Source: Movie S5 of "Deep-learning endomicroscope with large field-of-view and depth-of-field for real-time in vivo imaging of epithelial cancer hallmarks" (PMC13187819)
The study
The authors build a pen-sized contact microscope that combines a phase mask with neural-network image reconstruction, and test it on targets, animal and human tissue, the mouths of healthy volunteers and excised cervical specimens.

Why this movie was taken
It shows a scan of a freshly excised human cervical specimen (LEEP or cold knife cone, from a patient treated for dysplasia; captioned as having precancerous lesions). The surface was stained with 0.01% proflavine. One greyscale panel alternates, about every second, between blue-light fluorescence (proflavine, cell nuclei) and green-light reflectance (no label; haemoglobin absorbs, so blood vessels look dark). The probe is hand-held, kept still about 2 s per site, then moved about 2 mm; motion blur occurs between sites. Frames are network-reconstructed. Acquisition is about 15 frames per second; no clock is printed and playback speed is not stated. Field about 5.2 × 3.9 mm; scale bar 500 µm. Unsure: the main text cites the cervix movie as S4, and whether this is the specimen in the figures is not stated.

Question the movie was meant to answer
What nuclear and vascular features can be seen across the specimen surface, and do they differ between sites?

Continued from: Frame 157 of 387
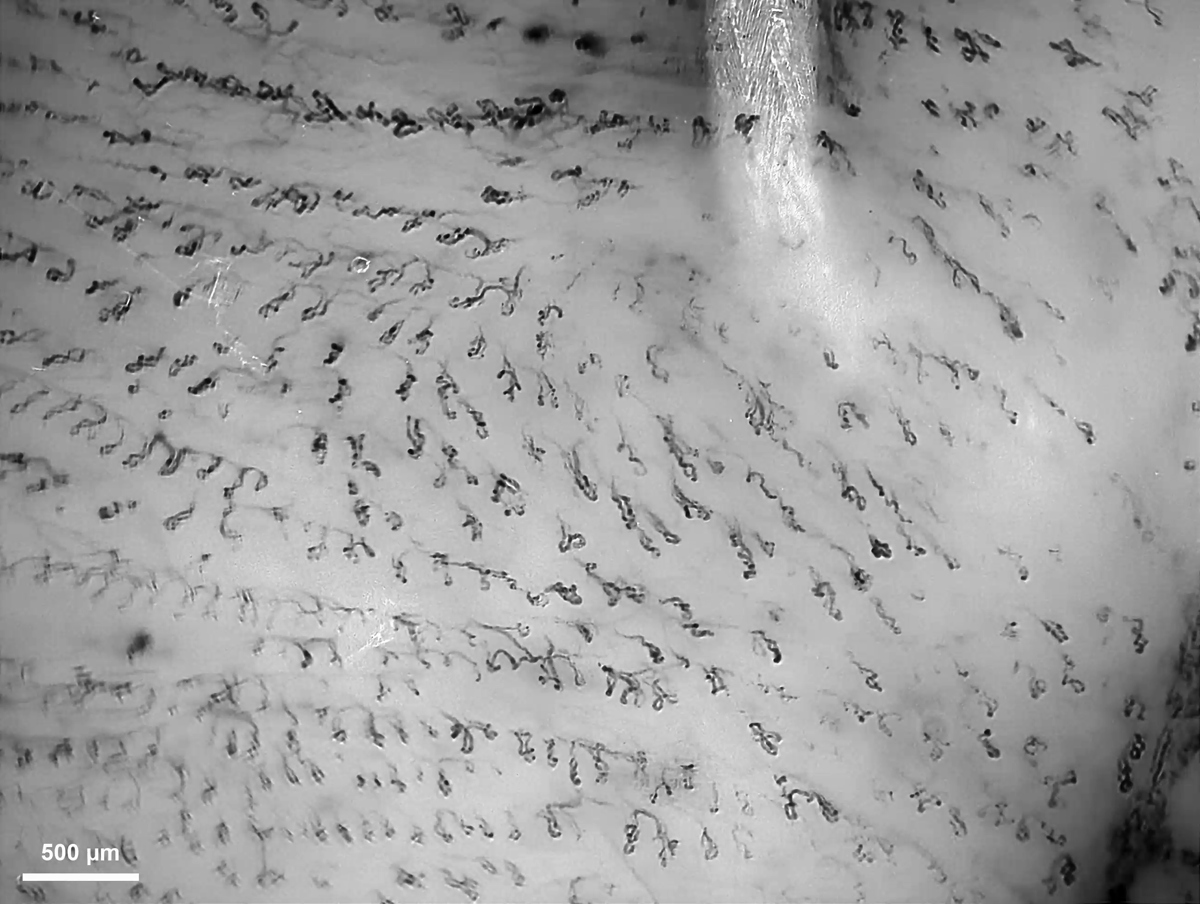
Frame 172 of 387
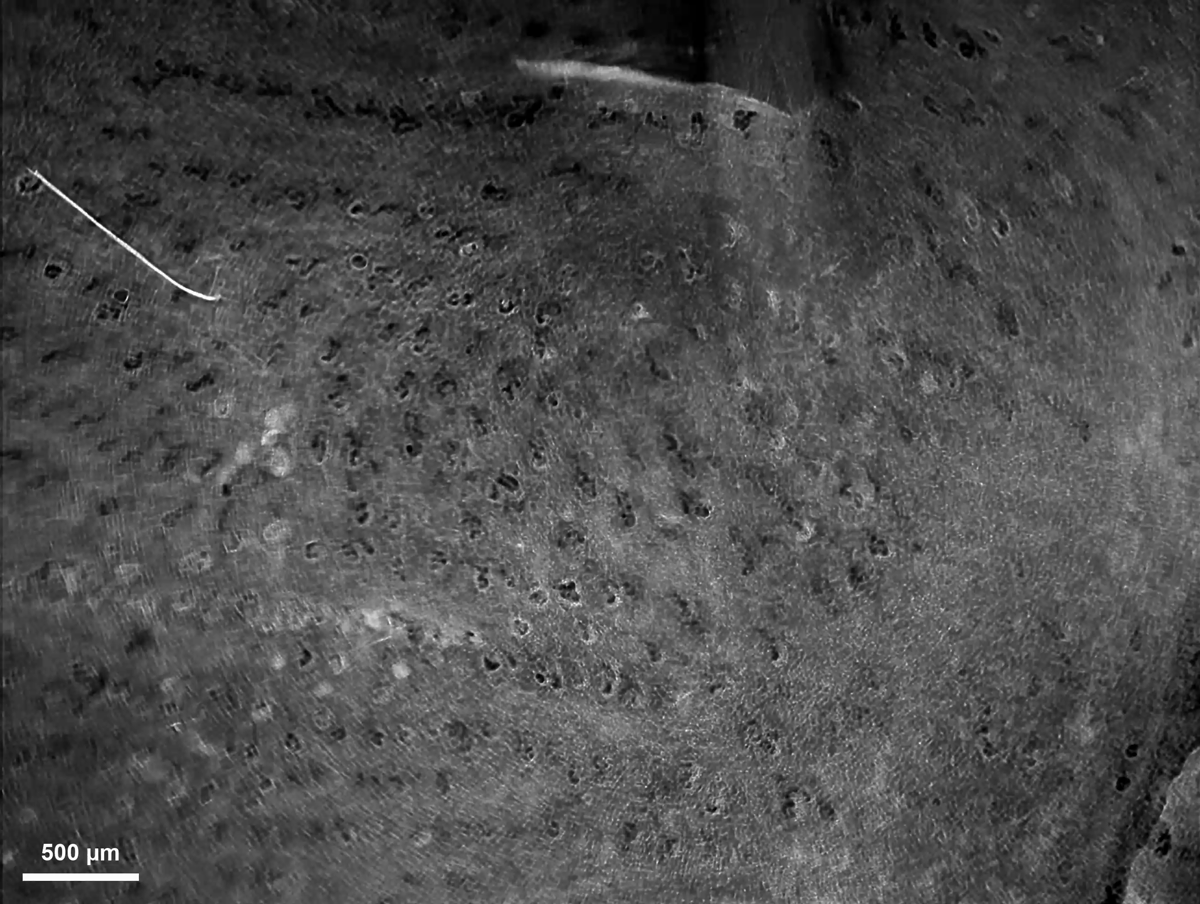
The specimen does not visibly change: through the green phase and the switch to blue, the loops stay almost perfectly registered, with no filling or emptying of their trapped blood. That stillness lets individual vessels be matched between views. Several long hairpins beyond the film keep only a dark spot at their terminal turn in the proflavine view, while their trailing limbs disappear, which supports tips rising toward the surface from deeper stroma.

On the sparse side most loops cast little or no shadow beneath a fairly even carpet of probable nuclei, again favouring deeper tips or thicker epithelium. Beside the furrow, however, several loops keep dark cores, so papillae there probably approach the surface again.

Some bright round patches overlie pale loops, but one cluster has no clear loop beneath it, so stained surface cells remain possible there. I see no distinct focus of crowded nuclei; a woven, possibly reconstruction-related texture limits comparison with the opposite side.

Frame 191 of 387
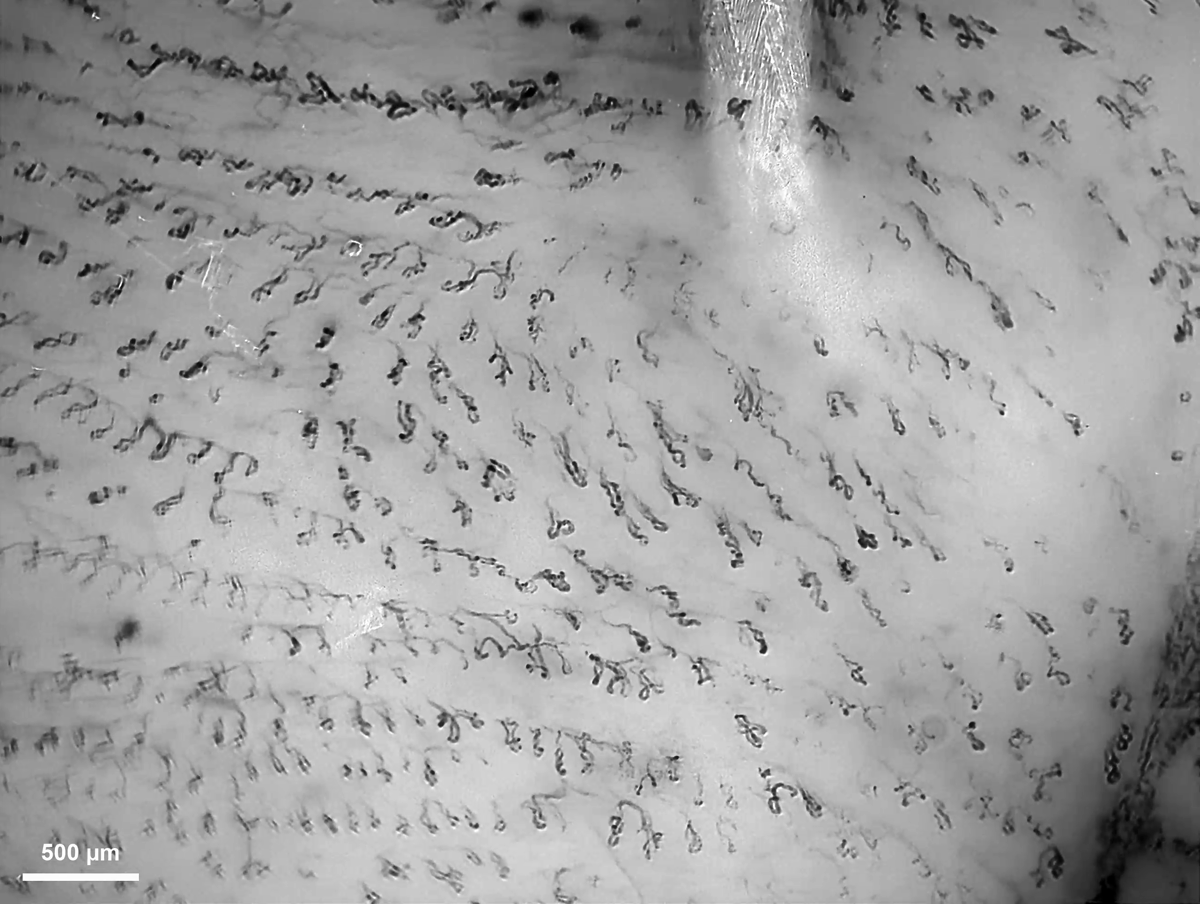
The specimen stays unchanged as the light goes from blue back to green: its loops remain registered to within a few tens of micrometres and neither fill nor empty, as expected of trapped blood.

Pairing the views refines the sparse side. Between the row ends and the furrow lies a zone hundreds of micrometres wide where even green light shows few vessels, under an even carpet of probable nuclei. Papillae there are probably fewer, not only deeper as I emphasised, though loops too deep for green light would also be missed. At the furrow's lip, loops are short, thick and coiled, and two keep dark cores in the proflavine view, so their tips probably lie close to the surface.

One bright patch in the pale-loop row also reflects strongly, as fine streaks; surface material probably contributes there, so I overstated blood-poor papillae.

Beside the film, weak fluorescence, a bright stained rim and blurred dark spots fit a shallow contact gap with stain pooled at its edge. Vessel pattern differs regionally; I see no clear mosaic or focus of crowded nuclei.

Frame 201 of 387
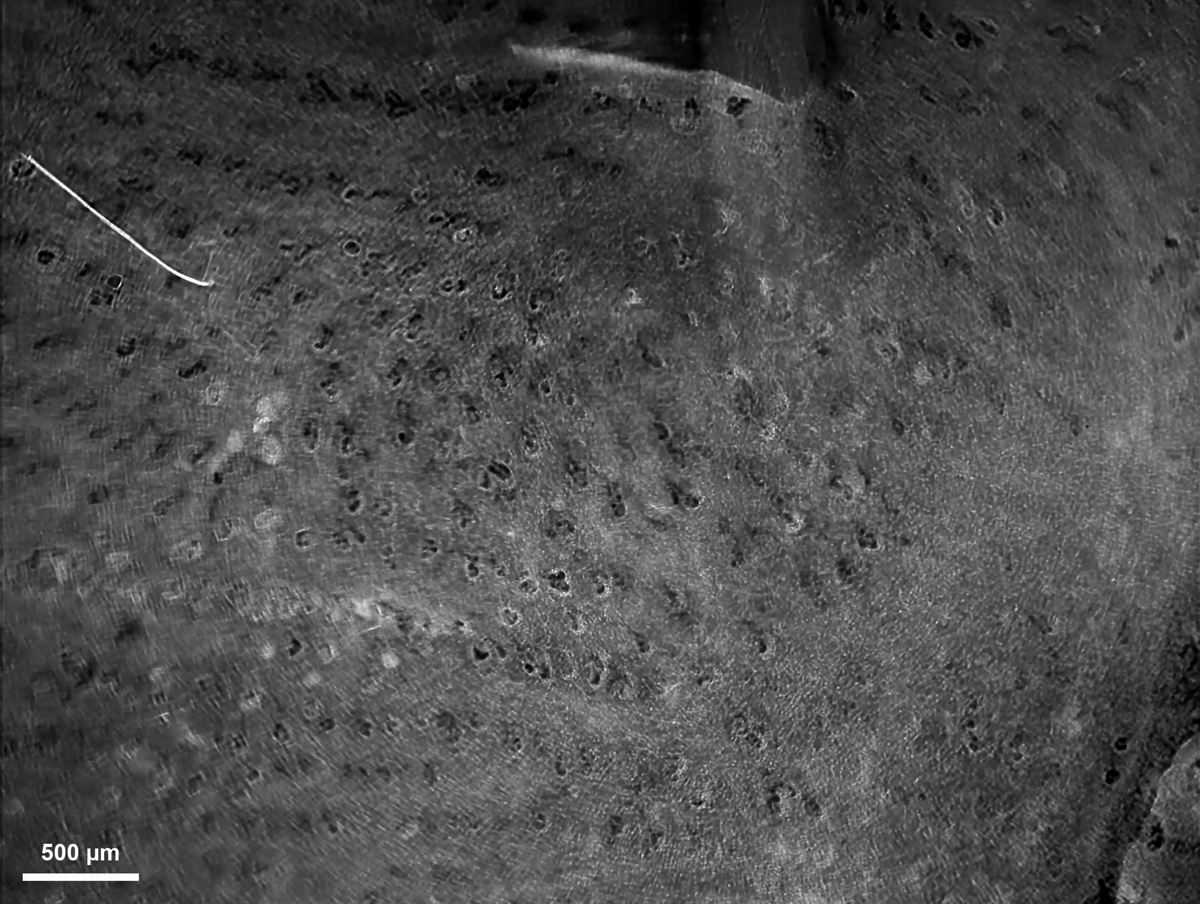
The specimen itself does not change: the loops hold their position and blood content through the green phase, then most of their limbs disappear within about two frames as the light switches to blue. That is far too fast and uniform for drainage, so only the depth and the marker being reported have changed.

Across the vessel-poor zone, proflavine again shows an even carpet of points, roughly 20–30 µm apart where it is crispest. If each is one nucleus, that spacing suits broad, mature squamous cells better than crowded immature ones. A nucleus spans only a pixel or two here, though, so its size cannot be judged and dysplasia is not excluded.

Beyond the furrow, the stained tissue contains dark spots of its own, probably superficial loop tips, so vascular papillae likely continue on both sides of the cleft. The bright cluster without matching loops still looks more like surface cells than blood-poor papillae.

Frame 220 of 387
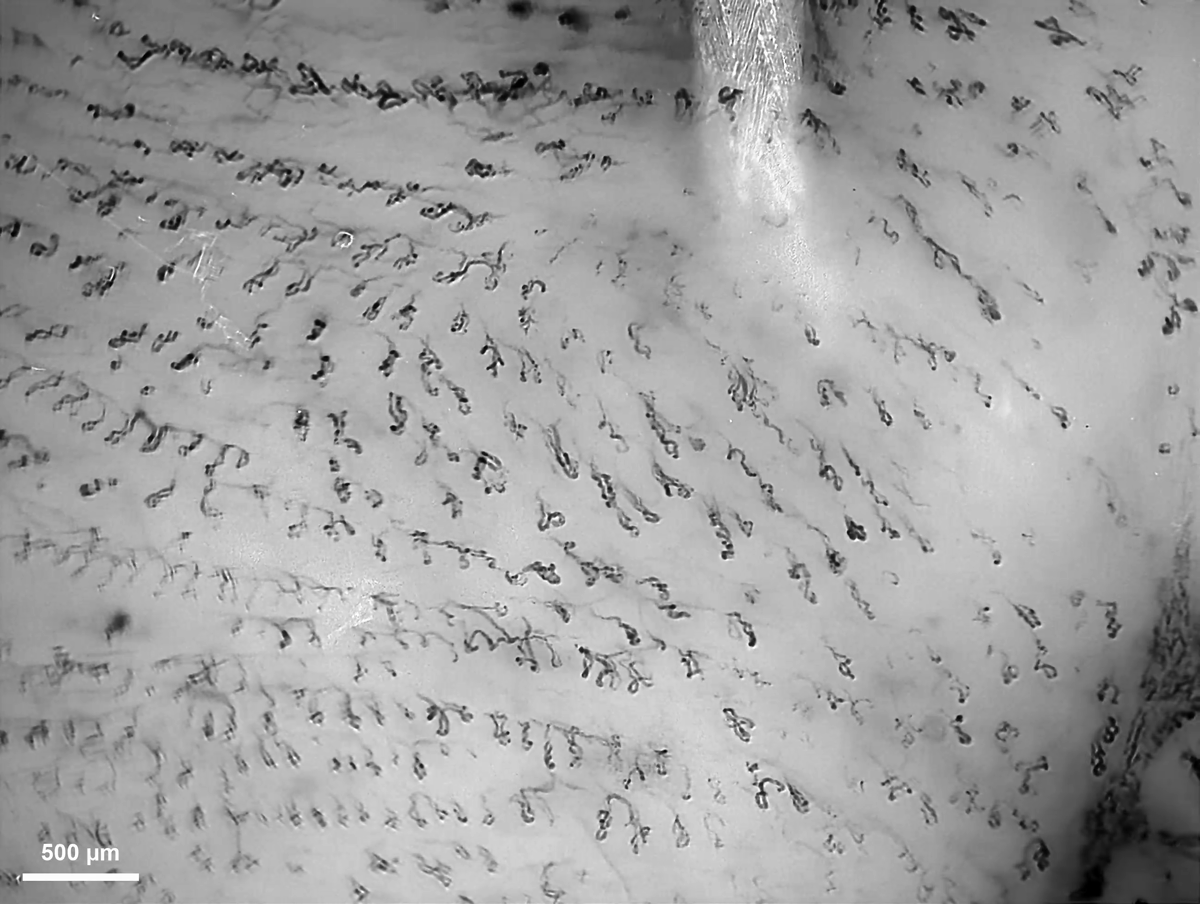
The specimen does not visibly change: its loops shift only a few tens of micrometres, and their limbs return abruptly with green light, without any sign of filling or emptying.

The paired views again separate depth from blood content. The crowded, thick row ending at the film stays dark under both lights, so its loops are probably blood-rich and close to the surface. Near the vessel-poor zone, one compact, lobed loop keeps its dark core in the proflavine view, while slender neighbours largely vanish and probably lie deeper. Many of these long loops point toward the vessel-poor zone, which suggests shared tilt of the papillae or drag under the probe.

The furrow's mottled wall is dark in both views; absorbing blood or a surface sloping out of contact could explain that.

The probable nuclear grain varies in crispness while the tissue is still and looks striped in places, so my 20–30 µm spacing is less secure evidence for mature cells than I implied.

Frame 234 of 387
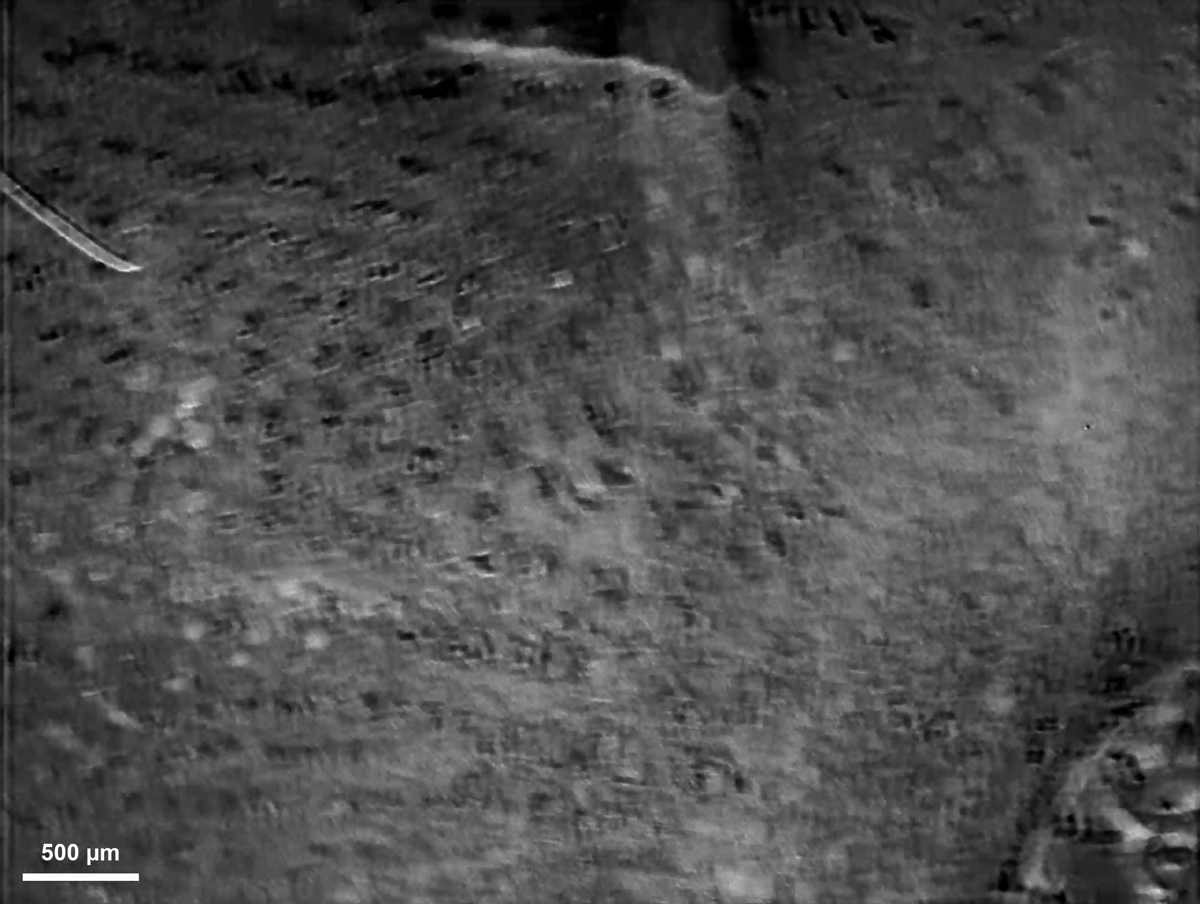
The vascular bed shows no visible biological change: its blood-filled loops stay put under green light, keep dark tips as the light turns to blue, then smear as the probe begins moving toward new tissue. Everything slides together by roughly 270 µm, so the loss of loop detail is motion blur, not drainage.

Just before the slide, proflavine again shows a fairly even carpet of fine points, probably superficial nuclei, across the vessel-poor zone, with no distinct crowded focus. The streaked texture that follows is blur and tells us nothing about nuclei.

Beyond the furrow, more stained tissue comes into view, with coarse bright folds and dark curved bodies unlike the even carpet. These may be papillae with large loops, or a folded or glandular surface; I cannot yet tell.

A thin, strongly fluorescent strand, a little over 1 mm long, travels with the tissue as it has through the earlier moves, so it probably is stained mucus or a fibre stuck to the surface. The film's bright rim travels too, in keeping with adherent fluid or mucus.

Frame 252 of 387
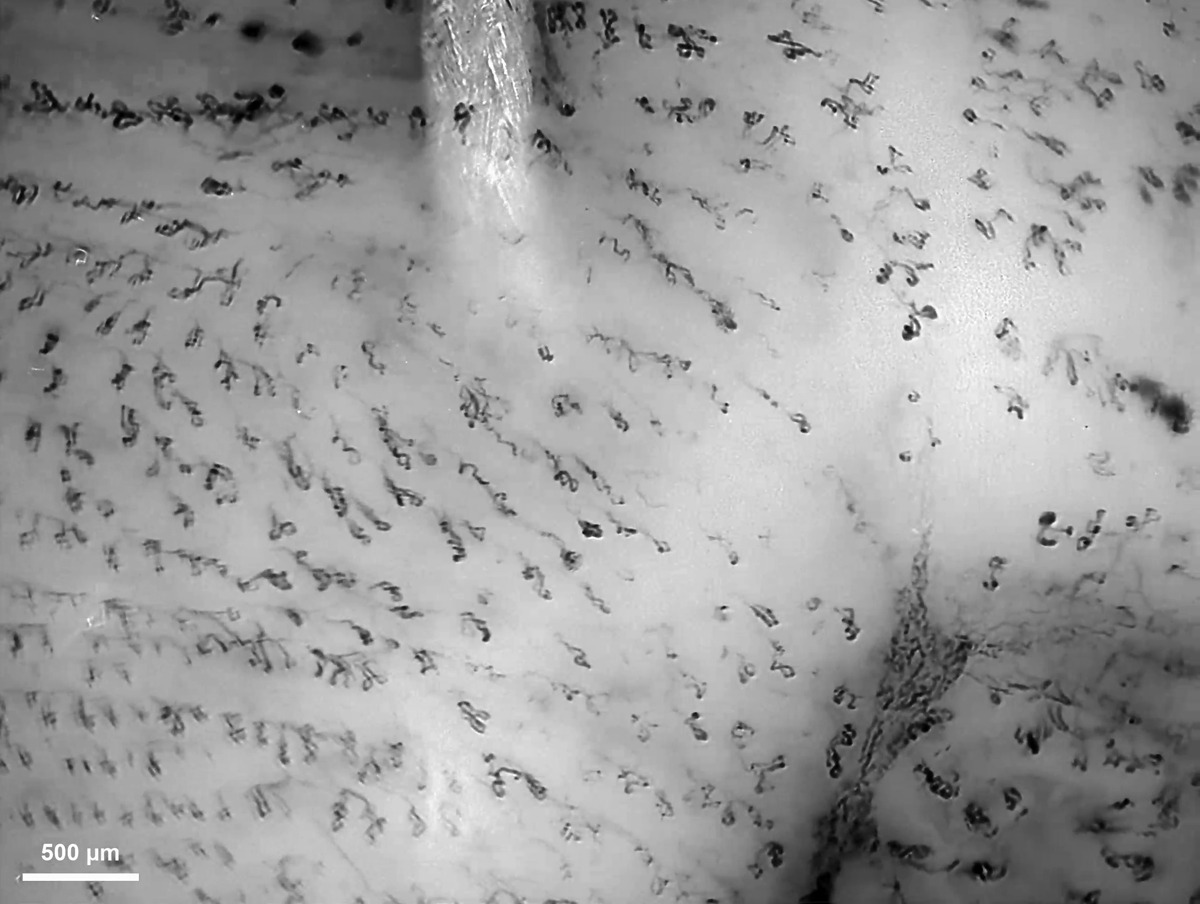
The specimen's vascular pattern changes across the furrow, and this is the clearest regional difference so far. The probe slid about 0.9 mm before settling, and the familiar loops came back with their blood unchanged. As in the earlier move, the tissue is squeezed by about 4% across the direction of sliding and starts to spread back once the probe slows.

Beyond the furrow, green reflectance shows thick, coiled or double-bulbed capillary loops, with some long fine vessels lying flat between them. This favours vascular papillae over the glandular surface I considered for the dark curved bodies, and no gland openings are evident. The loops are coarser and less ordered than the slender rowed ones; coarse punctation is possible, but inflammation, compression at the fold or magnified congestion would look similar, and nuclei are not reported in this light.

The furrow narrows to a seam leading into the vessel-poor zone, and loops resume past it, so that zone is a limited band. The dark mesh filling the cleft may be bloody mucus or debris, rather than the mottled wall I described, though a fine vessel network is possible. The film moved with the tissue, supporting adherence.

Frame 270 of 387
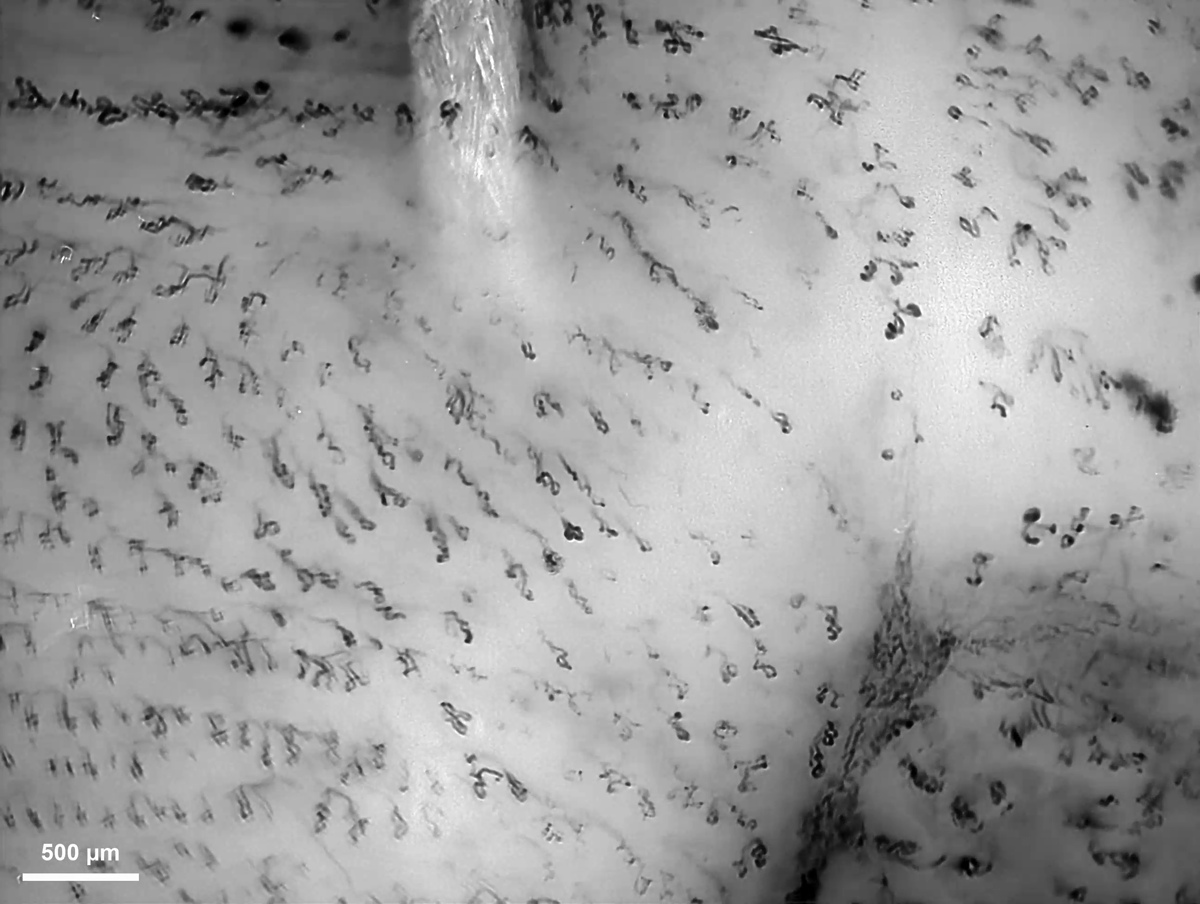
The tissue beyond the furrow now proves different in the proflavine view too, not only in its vessels. On the near side, an even carpet of fine points, probably superficial nuclei, covers the vessel-poor zone and fades toward the cleft. Beyond the cleft it gives way to a sharply edged, lobed surface of bright folds and dark hollows, some probably blood-filled loops. A raised or eroded patch, a lesion, or a change in epithelial type could do this, but so could poor contact with stain pooled along the edge. I cannot resolve its nuclei well enough to call dysplasia.

The cleft's dark mesh keeps its pattern under both lights, with grain running partly across it. That makes superficial blood-filled microvessels more plausible than the debris I favoured, though blood clinging in the crease still fits.

Elsewhere the loops neither fill nor empty, and slide together by only about 80 µm.

